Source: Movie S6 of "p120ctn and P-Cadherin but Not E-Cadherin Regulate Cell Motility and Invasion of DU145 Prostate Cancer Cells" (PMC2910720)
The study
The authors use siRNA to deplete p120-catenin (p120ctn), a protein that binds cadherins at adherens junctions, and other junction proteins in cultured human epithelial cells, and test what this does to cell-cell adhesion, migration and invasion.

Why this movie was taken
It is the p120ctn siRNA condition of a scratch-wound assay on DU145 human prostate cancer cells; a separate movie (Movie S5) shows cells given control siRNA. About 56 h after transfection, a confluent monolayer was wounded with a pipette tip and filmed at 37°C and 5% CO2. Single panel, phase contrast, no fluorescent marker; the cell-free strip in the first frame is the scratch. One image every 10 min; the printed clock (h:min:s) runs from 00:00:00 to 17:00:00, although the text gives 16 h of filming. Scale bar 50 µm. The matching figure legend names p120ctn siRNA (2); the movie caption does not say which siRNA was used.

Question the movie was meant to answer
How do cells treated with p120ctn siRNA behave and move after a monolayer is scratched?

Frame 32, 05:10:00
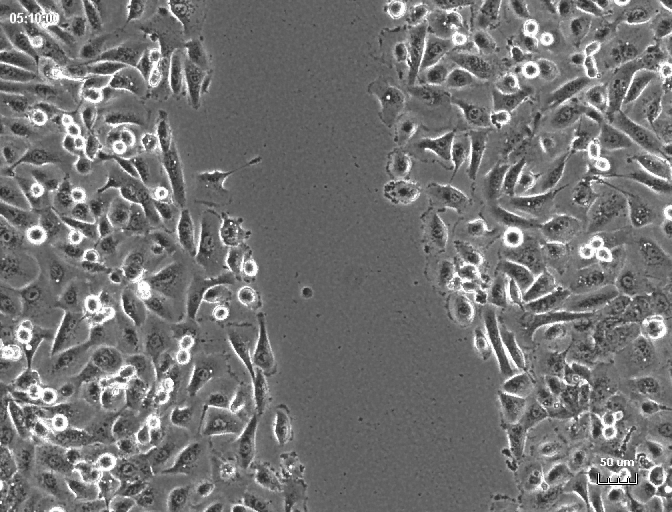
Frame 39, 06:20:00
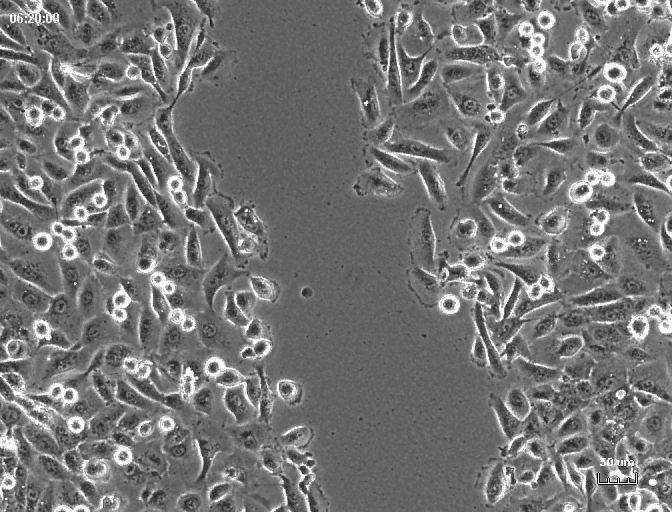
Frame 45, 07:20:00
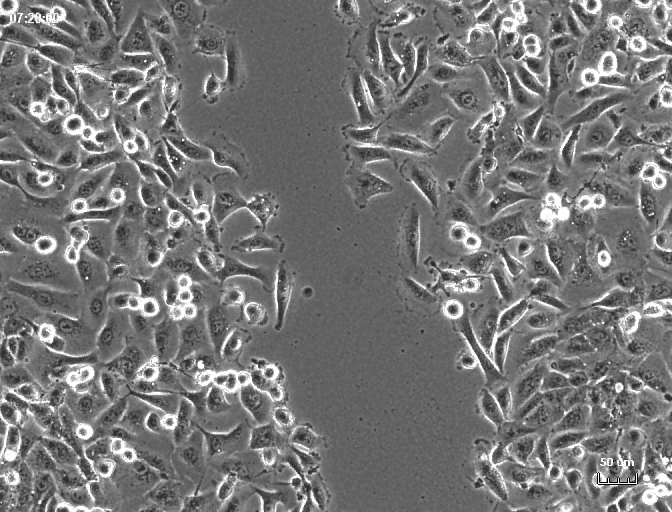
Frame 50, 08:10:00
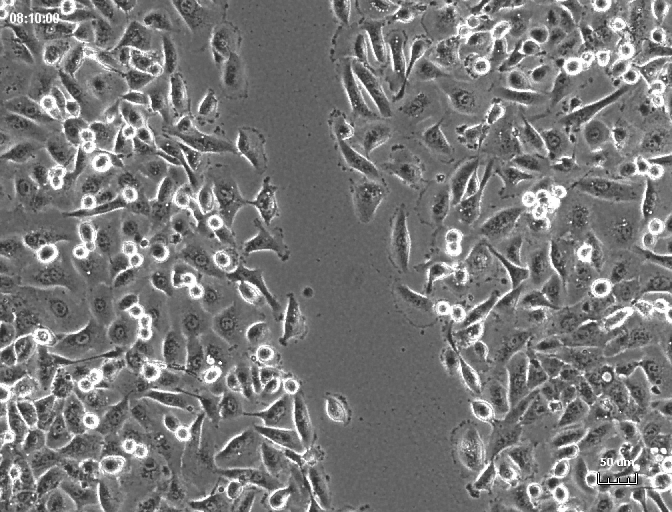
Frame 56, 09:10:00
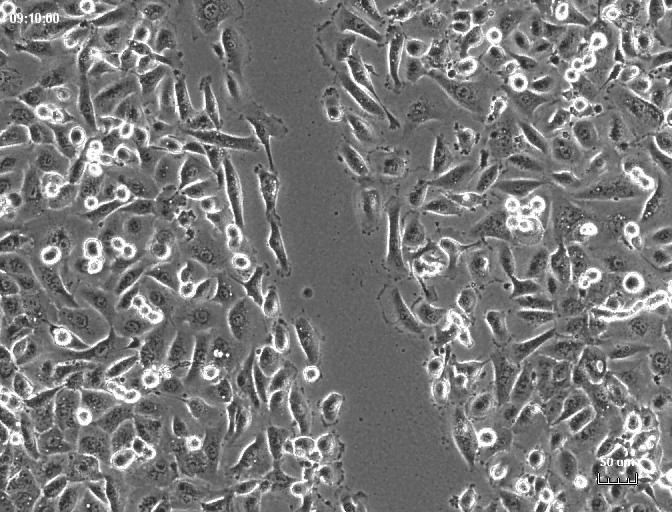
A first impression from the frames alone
One refractile sphere seems to stay round for about 12 h without dividing, spreading or floating off. Seen: a large bright sphere can be followed through the close-ups from about 04:50 to 17:00. It moves only slowly toward the wound, never becomes a pair, and never flattens. In the last hours it sits at the broad end of a spread, tapering cell. At 04:20 an oval, refractile-rimmed cell lies near its later position, so it may have rounded up during the movie. Established: ordinary mitosis lasts far less than 12 h, and an unattached cell would be expected to drift. Inference: it is a viable-looking rounded cell held on a neighbour, a cell in prolonged mitotic arrest, or a dead cell stuck to the sheet. The notes treat round cells as loose or mitotic, and this one fits neither class well.

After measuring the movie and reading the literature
One rounded cell stays round for 12 hours
In a scratched sheet of prostate cancer cells, one cell pulled itself into a ball, much as cells do before dividing, but stayed a ball for at least 12 hours while carried along with a two-nucleus neighbour; a 10.7-hour case in the control movie means there is no sign that loss of p120-catenin caused it.

What cannot be answered comes first: these are phase-contrast movies without chromosome or death markers, so why this cell stays round is untested.

What is seen is clear. A spindle-shaped cell in the left sheet draws in between about 04:00 and 04:50 and remains a sphere to the last frame, 12 h 10 min later. Every frame was viewed and two trackers follow one object, with no step above 6 pixels. It neither divides nor flattens. Among 160 large-sphere tracks in this movie it is the only one lasting 9 h or more, though tracks break in crowds. The first reader's observation holds, including the guess that it rounded during the movie.

Two details were added and tested. A binucleate cell travels with it: over seven hours their separation varies by 1.4 pixels, and 0 of 127 nearby control points is as steady. The cell is therefore probably carried by, or attached to, that neighbour, though whether on top or beside is unseen. Late on, its interior brightens and turns grainy, above the 95th percentile of other large spheres, which do not change. That is a change in this cell, perhaps deterioration.

The rounding resembles that of dividing cells, which mostly split after 20-50 min of full rounding; about 5 of 20 sampled tracks in the control and 4 of 20 here clearly divide. A prolonged or failed mitosis is the best single reading, at about 40%. Against it, most sampled spheres do not clearly divide, and a few cells in both movies round up and re-spread undivided. A live cell that lost its grip and is held by the neighbour is almost as likely (35%). A dying cell is possible. Engulfment is unlikely because the bright rim persists.

Nothing links it to p120-catenin loss. In the control scratch movie one cell rounds and stays round for 10.7 h, and in the sparse p120 movie another does so for 9.8 h, both viewed in every frame; the sparse control has none at 9 h. With one movie per condition, frequency cannot be compared.

The source paper measures migration; its Figure 3 shows many round cells in the 16 h panels without comment, and its cell counts at 48 h do not differ with p120 siRNA. Long mitotic arrest is well described under drugs, and p120 loss is reported to disturb cytokinesis and raise the G2/M fraction. What remains is one undrugged example of unproven cause: real, but of low interest.

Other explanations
1. Viable non-mitotic cell that lost substrate grip and is held by the binucleate neighbour (about 35%). For: coupling to that neighbour (0 of 127 control points as steady); small spheres ride on spread cells for about 12 h (f1-75, f26-98); rounding without division and re-spreading is seen in both S5 and S6. Against: larger than the small riders (radius 5-6 px). The coupling itself does not separate this from a loosely attached mitotic cell.

2. Dying or dead cell stuck to the sheet (about 17%). For: late brightening above the 95th percentile of other large spheres (152 vs 136). Against: no shrinkage, blebbing or loss of halo.

3. Cell-in-cell (about 4%). For: steady coupling to a binucleate cell; mitotic rounding can drive entosis (PMC5505699). Against: rim stays 235-253; no vacuole or crescent nucleus seen.

4. Several cells in turn, unseen division, or artefact (under 4% together). Against: unbroken in every frame, other spheres unchanged. A swap between 10 min frames is not strictly excluded.

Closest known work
Nearest opened: PMC3006339 (passages). Phase-contrast time-lapse of drug-arrested mitotic cells, average arrest 12-30 h before slippage. Same: round for many hours. Differs: Kinesin-5 inhibitor, other lines, mitosis established. Left as new: only an undrugged DU145 example with unproven mitosis, coupled to a binucleate neighbour.

PMC5192218 (passages): p120 loss causes cytokinesis failure and binucleate cells; early mitosis unaffected except slightly longer in U2OS; late mitosis longer. Differs: it does not describe many-hour arrest in the passages read, and here control shows long rounding too.

PMC9167299 (passages): p120 siRNA raises the G2/M fraction in lung cancer cells. Differs: population flow cytometry, other cells.

PMC5505699 (passages): mitotic rounding drives entosis in adherent cells. Differs: internalisation, not seen here.

PMC3557238 (abstract only): drug-induced mitotic arrest in DU145.

Seven searches gave no paper on spontaneous long rounding in DU145; the search covers only titles and abstracts in open PMC.

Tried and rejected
Identity swap or hidden division: not seen in frame-by-frame crops and two trackers. Metaphase plate from the dark interior: rejected, it follows the outline. Focus or contrast change as the cause of late brightening: rejected, other large spheres unchanged. Chance as the reason for the steady neighbour distance: 0 of 127 control points as steady. Automatic 'pair-ended' division scoring: rejected, passing neighbours are counted; replaced by eye on 20 random tracks per movie, though several rows are ambiguous. Rates between siRNAs: not claimed; mean detections 38 per frame in S6 and 18 in S5, tracks of any size at 9 h or more 4 and 3, with broken tracks and one movie per condition. Automatic tracking of the binucleate cell before about f52 was off target and dropped.

